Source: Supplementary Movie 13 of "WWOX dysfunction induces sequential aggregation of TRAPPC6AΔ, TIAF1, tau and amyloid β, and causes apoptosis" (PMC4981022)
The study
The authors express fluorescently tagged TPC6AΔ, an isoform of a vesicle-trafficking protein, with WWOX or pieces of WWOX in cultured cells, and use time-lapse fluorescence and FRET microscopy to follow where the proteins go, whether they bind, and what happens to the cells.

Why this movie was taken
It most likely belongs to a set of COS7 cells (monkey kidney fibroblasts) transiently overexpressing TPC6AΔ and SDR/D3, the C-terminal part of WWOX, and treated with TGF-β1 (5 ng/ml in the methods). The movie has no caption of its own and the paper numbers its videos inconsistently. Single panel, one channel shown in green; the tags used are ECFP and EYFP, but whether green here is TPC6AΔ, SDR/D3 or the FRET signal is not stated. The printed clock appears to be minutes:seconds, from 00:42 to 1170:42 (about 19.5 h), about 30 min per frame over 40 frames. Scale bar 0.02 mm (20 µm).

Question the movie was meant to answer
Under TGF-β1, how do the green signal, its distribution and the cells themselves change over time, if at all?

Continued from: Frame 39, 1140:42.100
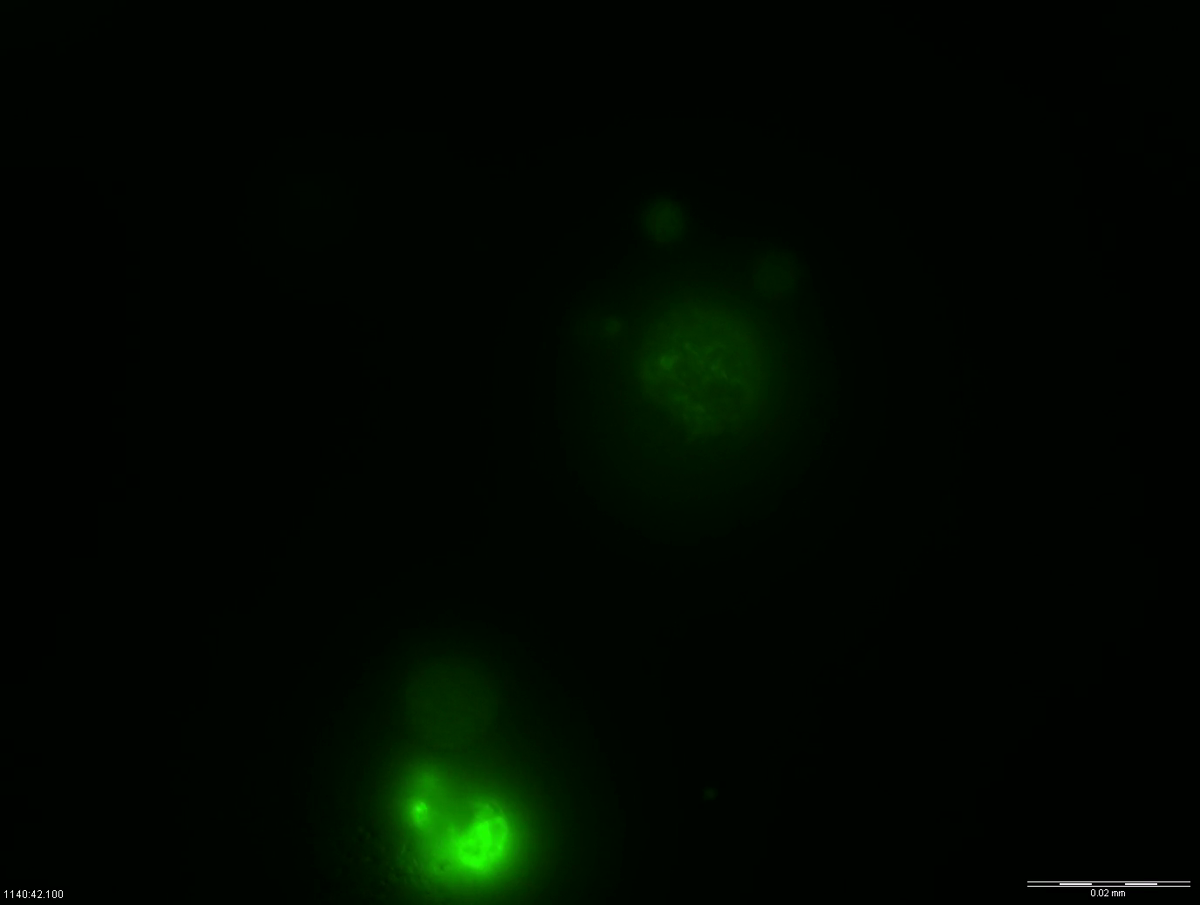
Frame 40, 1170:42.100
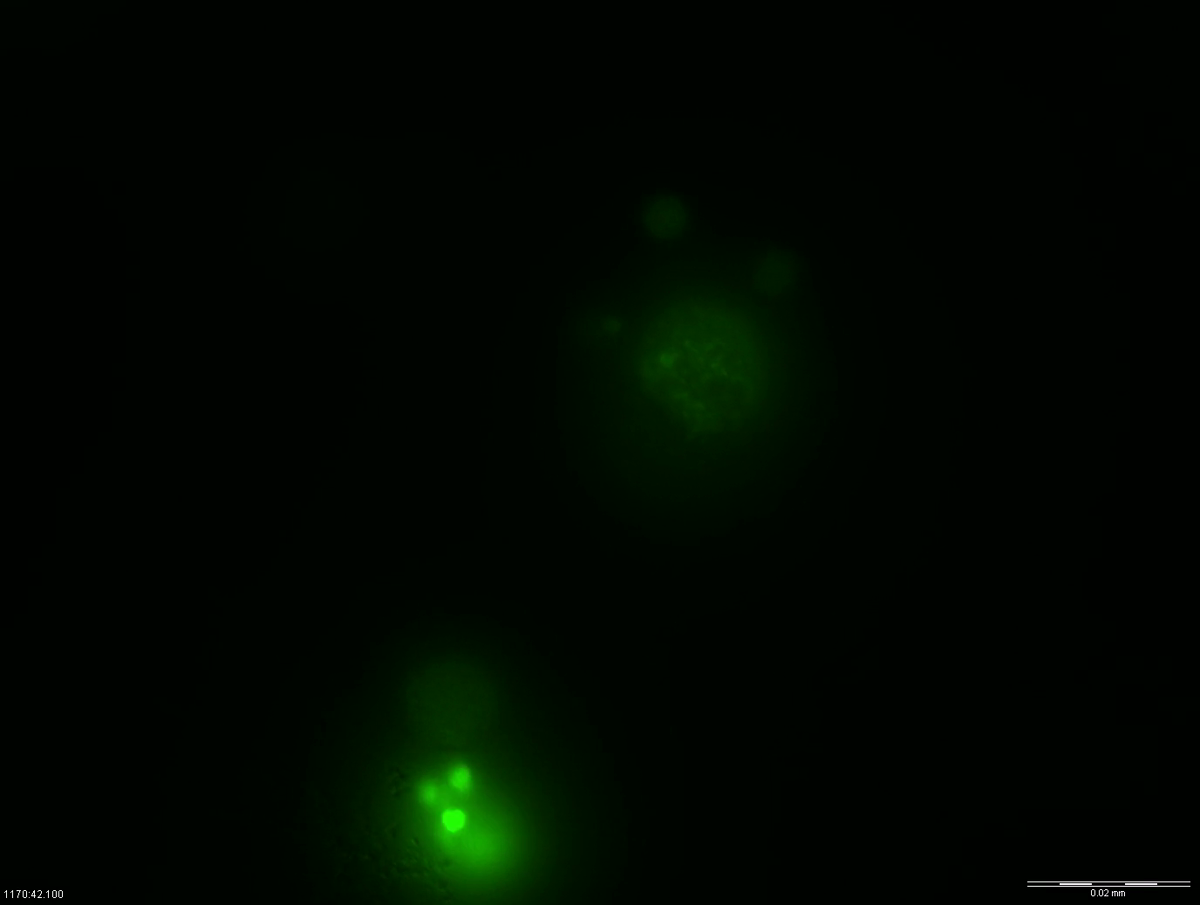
The survivor keeps breaking up or blebbing in this last half hour, so apoptosis remains the best explanation, although no death marker confirms it. Its mottled mass gives way to a smooth, hazy glow, and three compact bodies about 2-3 µm across now sit between it and the faint cell. They are probably blebs or apoptotic bodies packed with cytoplasm, pinched off by cortical contraction; the frames cannot show whether they have separated, and transmitted light shows small round bodies on a lumpy mass. The dead cell stays equally sharp, so the haze suggests that the survivor's main body has lifted or rolled out of focus, rather than a whole-field focus change.

The tagged protein is most intense in one body, through enclosure, condensation or aggregation, while total light falls about 11%, so some leakage is possible. The faint cell is little changed.

Over 19.5 hours, both brightly labelled cells rounded and then blebbed, about 12 hours apart, but their remains differ: the first is a flat, lysed ghost, the second still holds most of its label. Transmitted light shows that cells barely visible here, including the faint one, also rounded, so strong tagged-protein expression is not needed for rounding. Without untreated or untransfected controls, this still cannot separate TGF-β1 from imaging or culture stress.

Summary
TPC6AΔ is an isoform of a vesicle-tethering protein, and SDR/D3 is the C-terminal part of the stress regulator WWOX. In other work TGF-β1 drives TPC6AΔ aggregation and caspase-3 activation (PMC4414138), but this movie shows only one tagged signal and cell shape. At 00:42 the central COS7 cell is spread, with diffuse cytoplasmic signal and puncta around a dimmer nucleus. It retracts most processes by 30:42, becomes compact by 90:42 and blebs by 270:42, suggesting adhesion loss under cortical contraction. Its mean signal then halves and its remains freeze by 300:42; transmitted light of the same field shows it lysing into a flat ghost in that half hour.

The dimmer neighbour also rounds by 270:42 but survives longer. Its total light grows about tenfold between 30:42 and 990:42, fastest from about 240:42 to 690:42 and slowly afterwards. Its footprint shrinks much less, so packing cannot account for this; continued synthesis is likely, with stronger FRET less so. It rolls against a very faint, rounded cell, begins blebbing or fragmenting by 1020:42, and three compact, bright bodies lie beside its hazy main body at 1170:42. Apoptosis is plausible for both cells, with the first ending in lysis, but unproven.

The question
The movie answers partly. It clearly shows that the signal and the cells change: both brightly labelled cells round (00:42 to 270:42) and later bleb, one by 270:42 and the other by 1020:42. Signal falls in the first after blebbing (300:42) but rises steadily in the second before it (30:42 to 990:42). It stays mainly cytoplasmic, without clear nuclear accumulation or general aggregation. Half-hourly frames could miss the 40-60 min shuttling reported elsewhere (PMC4650446). The compact bodies at 1170:42 could be blebs, fragments or aggregates. The movie cannot show that TGF-β1 caused any of this, because it has no untreated or untransfected control, no death marker and no stated identity for the signal, which is most probably directly excited EYFP.

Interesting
First, rounding and blebbing are separated by very different delays: a few hours in the central cell, over 12 hours in its neighbour. Even barely labelled cells round in transmitted light, so rounding may be a shared stress response that does not set the time of death. I am fairly sure of the delay, unsure of the cause. Caspase-3/7, annexin V and a membrane-impermeant dye, with and without TGF-β1, caspase or ROCK inhibitors, would test it.

Second, the neighbour brightens for hours before fragmenting. Accumulating protein might become toxic, although the central cell died without a comparable rise. The brightening is clear; the link is speculative. Controlled expression, with donor, acceptor and FRET measured separately, would separate dose from binding.

Third, puncta remain in the dead central cell after its diffuse signal falls, suggesting a membrane-bound or insoluble pool beside a soluble one. I am moderately sure, because lysis should release soluble protein, though focus also varies. Photobleaching recovery, digitonin permeabilisation and Golgi, endosome or aggregate markers would test this.

